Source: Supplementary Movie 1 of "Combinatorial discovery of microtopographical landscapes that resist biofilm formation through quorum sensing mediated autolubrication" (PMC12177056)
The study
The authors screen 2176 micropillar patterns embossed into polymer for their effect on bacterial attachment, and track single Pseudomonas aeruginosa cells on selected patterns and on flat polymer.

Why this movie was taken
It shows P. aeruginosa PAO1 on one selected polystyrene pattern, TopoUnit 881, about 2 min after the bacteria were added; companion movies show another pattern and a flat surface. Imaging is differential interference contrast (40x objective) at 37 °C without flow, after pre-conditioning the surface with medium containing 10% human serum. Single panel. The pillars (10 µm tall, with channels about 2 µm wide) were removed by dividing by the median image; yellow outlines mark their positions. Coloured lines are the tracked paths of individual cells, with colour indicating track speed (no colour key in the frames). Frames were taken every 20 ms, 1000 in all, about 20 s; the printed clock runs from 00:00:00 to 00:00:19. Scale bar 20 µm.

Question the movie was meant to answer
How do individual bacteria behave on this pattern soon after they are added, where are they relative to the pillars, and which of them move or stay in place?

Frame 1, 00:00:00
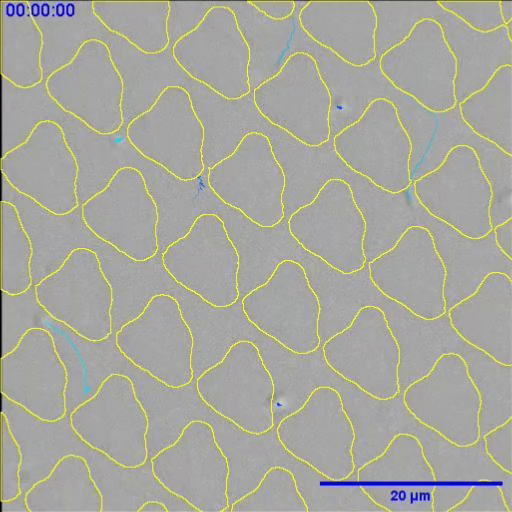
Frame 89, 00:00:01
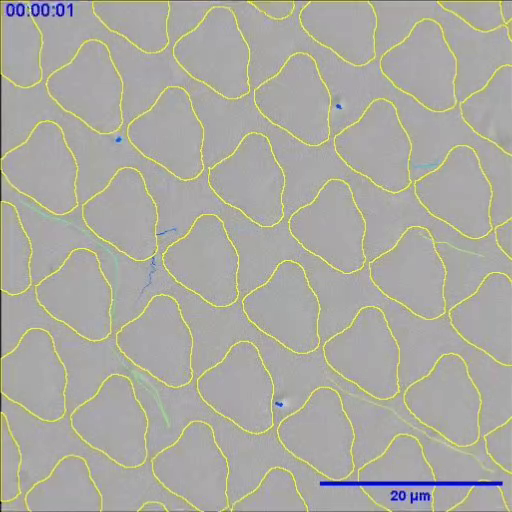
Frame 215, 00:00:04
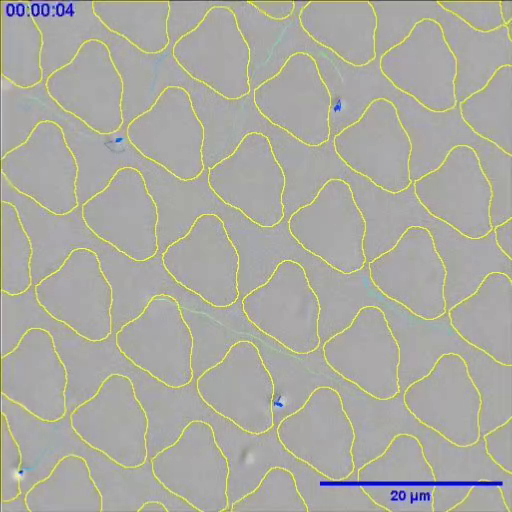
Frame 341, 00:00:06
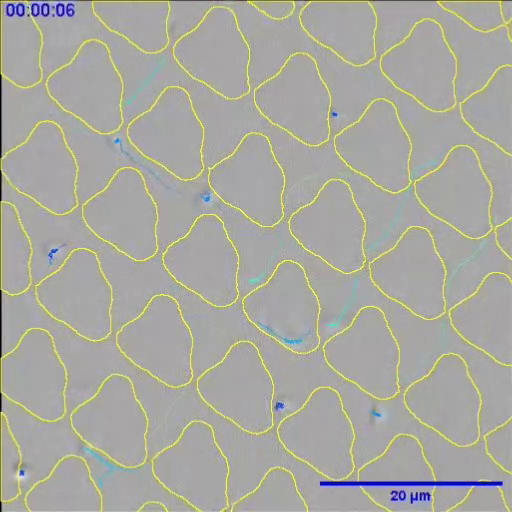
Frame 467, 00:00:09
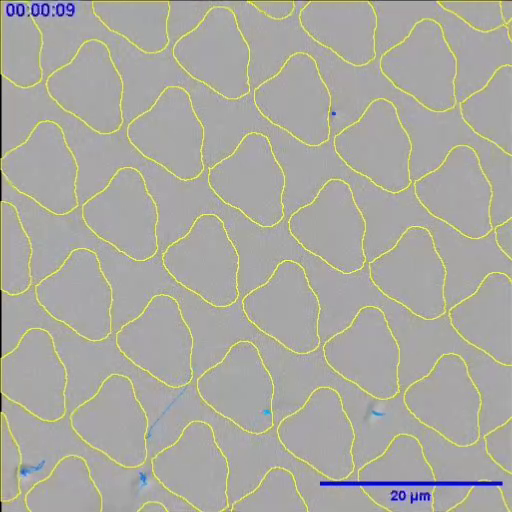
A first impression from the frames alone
Removing pillars with the median image could also erase cells that stay put for more than half the movie. Background: pillars were removed by dividing by the median image. If the median came from these 1000 frames, a cell motionless for over about 10 s would become part of it and largely vanish, while one that left later could leave an inverse ghost. Frames: the longest hold followed to its end is about 10 s (upper beside-pillar cell), near that limit, and that cell shows little halo in its last seconds. Inference: the impression that nearly all contact is reversible may be partly selected by the processing. My notes say companion movies keep cells visible for nearly 20 s, so residual wobble or a different median may protect some.

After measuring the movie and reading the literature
Pillar removal leaves faint ghosts of lingering bacteria
Dividing each movie by its own median image, done to erase the pillars, leaves faint reversed images where some bacteria lingered (4 of 6 long stays checked here); whether it fully hid any bacterium that never moved cannot be tested from these files.

Untested first: no file here can show whether a bacterium that never moved was erased from Movie 1. That needs raw frames or the fluorescent channel.

To see bacteria between pillars, the authors divided each image by the median of its own 1000-frame series. A cell that rests in one place must then be shown relative to a reference that partly contains it. The first reader predicted two signs: fading, and inverse ghosts when the cell is away.

The ghosts are there. I used each resting cell's shading as a template and asked how strongly it appears, reversed, in frames when the cell is absent, compared with 60 random sites. In Movie 1, 4 of 6 holds left one, at 9-28% of the cell's contrast. The two longest, 34% and 41% of the movie, left the strongest. The lower-left ghost is visible before its cell arrives, which a residue deposited by the cell could not explain. Holds of 15% and 26% left none. A simulation of self-median division gives ghosts of the same size. In Movie 2 a pillar cell reverses to -35% of its early shading, though it also shifts about 11 pixels and its track has gaps, so tilt may contribute; a second cell, held for 17%, left none. Slow drift in pillar shading may add to the late values.

The reader's own example fails. The upper cell rests in two places for about a quarter of the movie each; its halo drops when it moves against the wall, and the second place has no ghost. Position or tilt is the likelier cause.

How much this matters is inference. In simulation, holds under half the movie lose part of their mean contrast, holds over half lose most of it, and a wobbling cell remains visible frame by frame; only a truly still one disappears. None of the cells I counted was lost to view. If still cells are lost, the loss should be greatest on flat and pro-attachment surfaces, where more cells stay (Fig. 5e), so it would more likely weaken than create the reported difference. The 4 h attachment comes from fluorescence. That nearly all contact is reversible is the reader's impression, not a claim I found in the passages read.

The principle is in print: an earlier P. aeruginosa tracking paper says its stack median removes "background signal, including attached cells", and another study builds its correction image from several locations. What is left is a measured case of a known processing limit, which this paper does not mention where I looked.

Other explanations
1) Median from other data or a longer recording (Fig. 5 legend says "20 s ... for 2 min"). Against: Methods text, and ghost sizes that fit holds measured within this movie. 4%.

2) Ghosts are pillar-shading drift. For: drift is real, window sd 4.1, 1.4, 3.6 from start to middle to end. Against: random sites in the same frames average near zero, and in the traces the lower and lower-left projections drop below zero as the cell leaves. Random sites were not matched for pillar edge, so drift may add to the late part. 8% as the main cause.

3) Movie 2 reversal is a real tilt or height change. The cell does shift about 11 px and I cannot separate the two in that cell alone; the Movie 1 ghosts, with the cell absent, are free of this. 10% for that cell.

4) The upper cell's late faint halo is a new position or tilt against the wall, partly under outline and track. Preferred for that cell, 80%: the drop coincides with the move and place B shows no ghost.

5) Overlay or compression artefact: overlay pixels masked; three of four empty Movie 2 patches show no pixel over threshold, but the fourth (440,420) gave 27, non-reversing. 3%.

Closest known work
PMC6759568 (Hook 2019, P. aeruginosa; opened) is nearest: for holograms, "the median image over the stack was subtracted to remove background signal, including attached cells". Same: own-stack median and its consequence. Different: subtraction on holograms; DIC images were flattened line by line and thresholded, and stationary cells were counted from DIC. Left as new: only the demonstration, with sizes, that such ghosts exist in this paper's Movies 1 and 2.

PMC6553751 (E. coli adhesion; opened): builds its artefact image from several capillary locations, which should avoid subtracting adherent cells.

PMC12423643 (opened): the passage returned does not discuss median background.

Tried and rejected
My first draft said Movie 1 had no ghost, from a blob scan with a 6-level threshold; the template test with controls overturned it. A check alone, without random-site controls, was not relied on. Sign-opposite fractions are weak evidence in themselves, since they reach 88-93% where projection is only -0.05 to -0.08 and even 87% where it is 0.00. The upper cell's faint late halo as proof: rejected. Late-minus-early pillar pattern: partly circular. Movie 2 autocorrelation: overlay-contaminated. Track presence beside the Movie 2 pillar cell: 444 of 481 frames with blue pixels, gap at frames 307-339, so continuous tracking is not shown. Checks failed on memory and were redone. Searches 22, 30, 31, 35 and 21 gave no closer match.

